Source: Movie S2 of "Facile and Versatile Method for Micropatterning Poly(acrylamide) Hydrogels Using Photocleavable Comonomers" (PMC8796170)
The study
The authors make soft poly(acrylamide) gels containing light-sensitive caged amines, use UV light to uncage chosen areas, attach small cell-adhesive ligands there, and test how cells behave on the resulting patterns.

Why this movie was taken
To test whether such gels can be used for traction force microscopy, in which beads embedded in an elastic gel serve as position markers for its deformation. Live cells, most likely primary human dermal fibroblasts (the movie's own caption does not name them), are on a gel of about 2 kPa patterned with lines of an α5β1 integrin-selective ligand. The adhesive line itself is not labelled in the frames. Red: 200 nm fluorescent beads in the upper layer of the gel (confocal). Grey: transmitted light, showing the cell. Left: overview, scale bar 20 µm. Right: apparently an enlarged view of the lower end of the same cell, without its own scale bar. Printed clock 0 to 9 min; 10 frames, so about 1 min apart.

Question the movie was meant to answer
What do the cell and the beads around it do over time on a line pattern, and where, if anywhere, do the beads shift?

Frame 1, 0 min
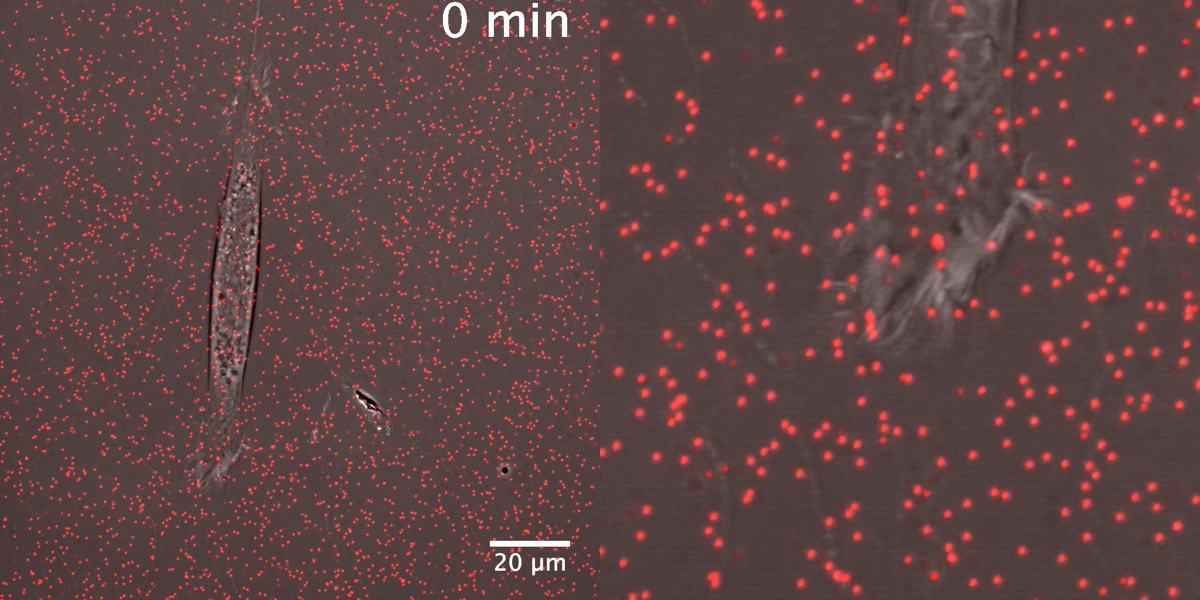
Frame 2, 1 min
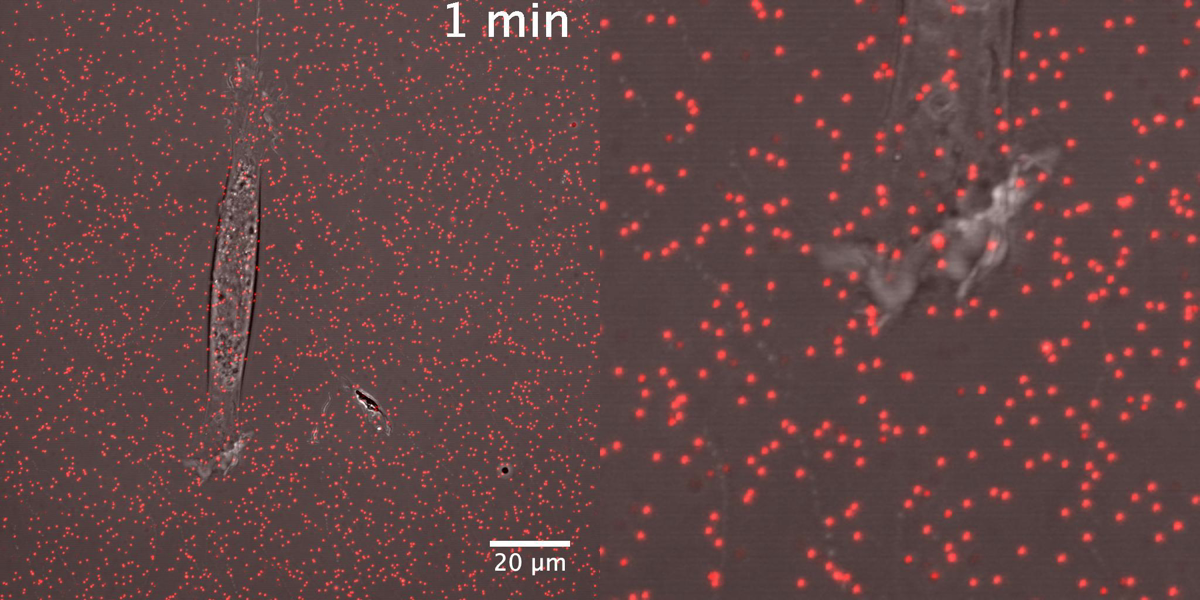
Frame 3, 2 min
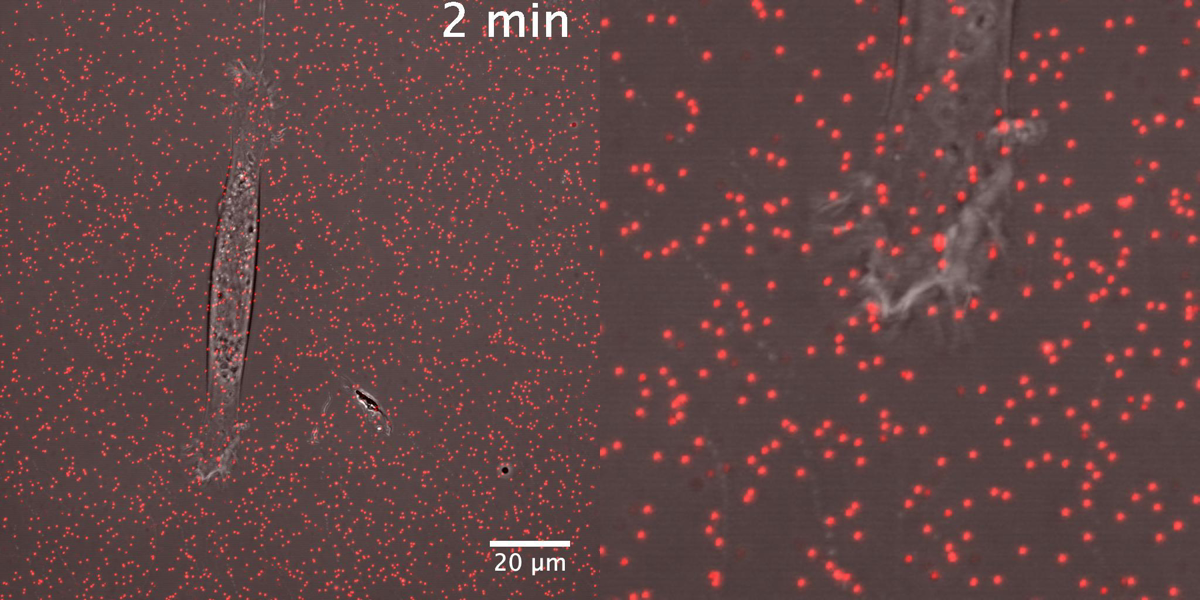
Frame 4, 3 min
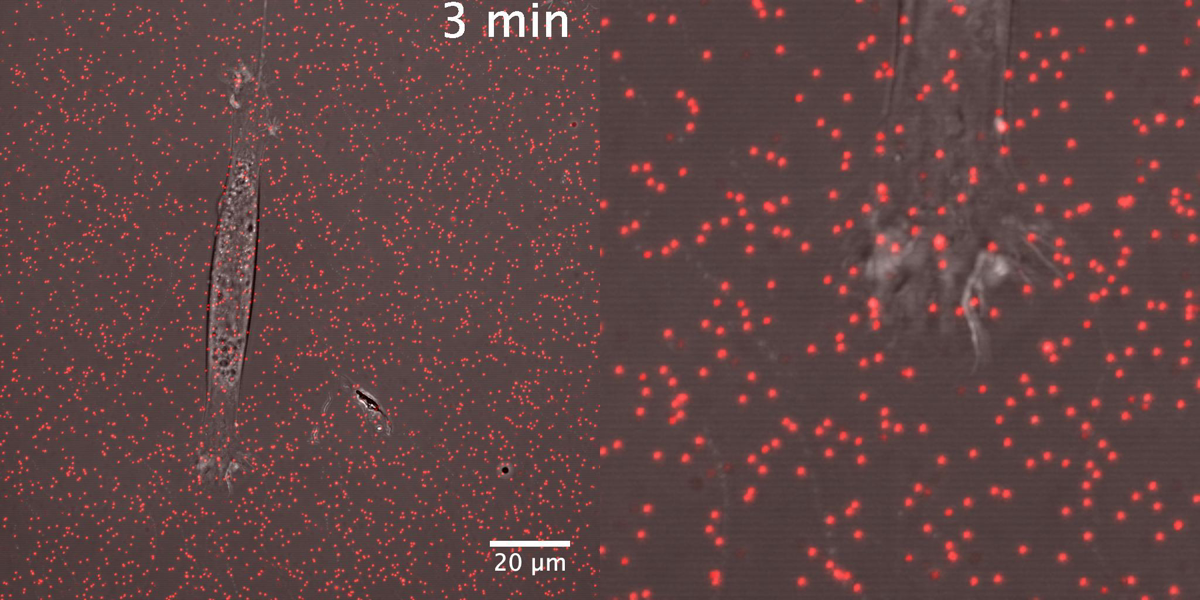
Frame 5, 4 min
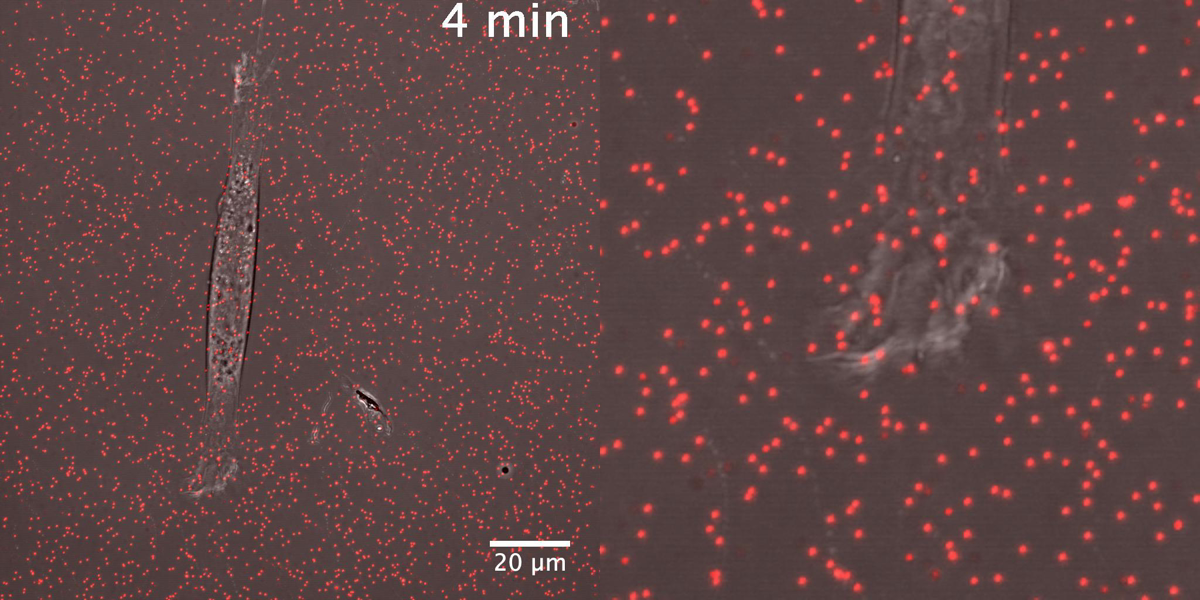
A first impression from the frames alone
The line separating inward-moving from outward-moving gel travels outward, away from the cell body. Seen: some beads slightly nearer the body on the pulling flank are first dragged toward the body, stall near 5-6 min, then move back toward the tip for three consecutive minutes (7-9 min). Beads farther out keep moving inward. The notes put the shift at about 7 µm at the lower tip and 3-4 µm at the upper end. Established: adhesions mature, slip or disassemble while new ones form nearer the edge. Inference: load is handed from older α5β1 adhesions to newer distal ones, so the grip zone walks outward although the body stays put. A local contraction of the thin region could give part of the pattern.

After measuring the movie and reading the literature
A gripping cell end shifts its pull outward
In the one cell filmed, gel near each end is first pulled toward the cell and then springs back at a few spots while the pull grows several micrometres farther out, which may mean that the cell shifts its load from one foothold to another.

A fibroblast stretched along an adhesive line grips soft gel at its two ends. Does the boundary between gel moving toward the cell and gel moving away travel outward?

What cannot be tested comes first. There is one cell, no adhesion label and no relaxed image of the gel, so neither the identity nor the age of any grip is seen, and every force is a change from an already strained first frame.

The movement is real. After far-field drift correction, the dividing line on the left flank of the lower tip moves from 12.6 to 21.6 µm, with non-overlapping intervals. At the upper end it moves about 5 µm outward. That is 2 of 2 ends of one cell, but at the lower tip only 1 of 2 flanks: the right flank shows no steady walk. The spring-back is sparse. Of five beads near the lower-left grip, three return by 0.39-0.70 µm, beyond anything in quiet gel, and two do not exceed noise; two neighbouring beads reverse at the upper end. Beads farther out keep moving inward.

I favour a load hand-over, at about 60%. In the elastic inversion a proximal zone gains about 11 nN of inward pull by 4 min, holds, then falls back to about 4, while a distal zone reaches about 16. In simulations a distal pull alone does not create false proximal unloading. Yet much of the unloading depends on two beads: without them it falls by more than half. The neck also changes outward by about 26 nN, mostly before the proximal zone unloads, which a simple hand-over does not explain. A local contraction of the thin tip therefore stays a serious rival, at about 28%.

Whether the grip walks or load switches between fixed places is undecided. An early comparison favoured fixed sites; a fuller one reversed it, so I withdraw that point. The left ruffle edge seems to advance about 4 µm, by eye only.

The paper reports none of this. It says only that deformations are confined to the line axis, and Figure 6B is one before/after map; Figure 4 and the supplement add nothing on it. The nearest paper opened describes alternating contraction-extension centres near both ends of fibroblasts in 3D matrix; adhesions that load and then let go are also known. What is left is a measured example, in one cell, of a known kind of behaviour.

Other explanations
1. Local contraction of the thin tip region (distal gel pulled in, proximal and neck gel drawn out), without an older grip letting go: about 28%. For: neck outward (+26 nN) and tip inward (about -30 nN) changes nearly balance at one smoothing level, and the neck change is steady from the start. Against: the reversing beads had themselves been pulled inward just before, and the proximal zone is still net inward at 9 min. A relaxed reference is needed to decide.
2. Independent events, proximal slip or sliding plus an unrelated distal protrusion: about 10%. Ruffles change position every minute; 1-min sampling without an adhesion label cannot separate this.
3. Drift, focus, tracking or splice artefact: about 2%. The pattern survives affine drift correction, appears in both panels, and reversing-bead brightness shows no trend. The panels are one recording, so they are not independent.
4. Gel creep: unlikely (inference), since the return is local.

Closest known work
Nearest opened: PMC9395190 (passages): fibroblasts in 3D cell-derived matrix make contraction-extension centres on both sides of the nucleus, oscillating in place in non-migrating cells and travelling with migrating ones, imaged at 1 min. Same: matrix near both cell ends alternates between moving in and out. Differs: 3D, tied to the nucleus or cell movement, no outward shift with a still body.
PMC11217342 (passages): induced KANK1 activation gives a transient local traction rise, then sliding and disassembly of that focal adhesion. Same: load then let go. Differs: induced, single adhesions, no outward hand-over.
PMC8942371 (passages): protrusion-retraction cycles related to local traction and Rac1; no outward relocation in the passages read.
PMC3312244 (passages): review; new adhesions form at the front and mature under force or disassemble.
PMC4167701 (opening only): filopodial adhesion maturation with local lamellipodial cycles.
From memory, not opened: Beningo et al. 2001 on strong transient pulls at new frontal adhesions; stick-slip on 1D lines. Searches did not return them.
Left as new: only the measured outward shift of the dividing line at both ends of one still-bodied cell on an α5β1-ligand line.

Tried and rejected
Fixed-site preference: withdrawn, since adding relocating sites overturned it. Reading the five-bead average as five reversing beads: rejected; 3 of 5 exceed noise. Drift as the cause: rejected. Spurious unloading from the inversion: rejected by synthetic sources. Focus change: no trend in the two strongest reversing beads. Automatic ruffle-edge detection: unreliable, so edge advance is by eye only. Steady walk on the right flank: not found. S3 grid tracking: too coarse.

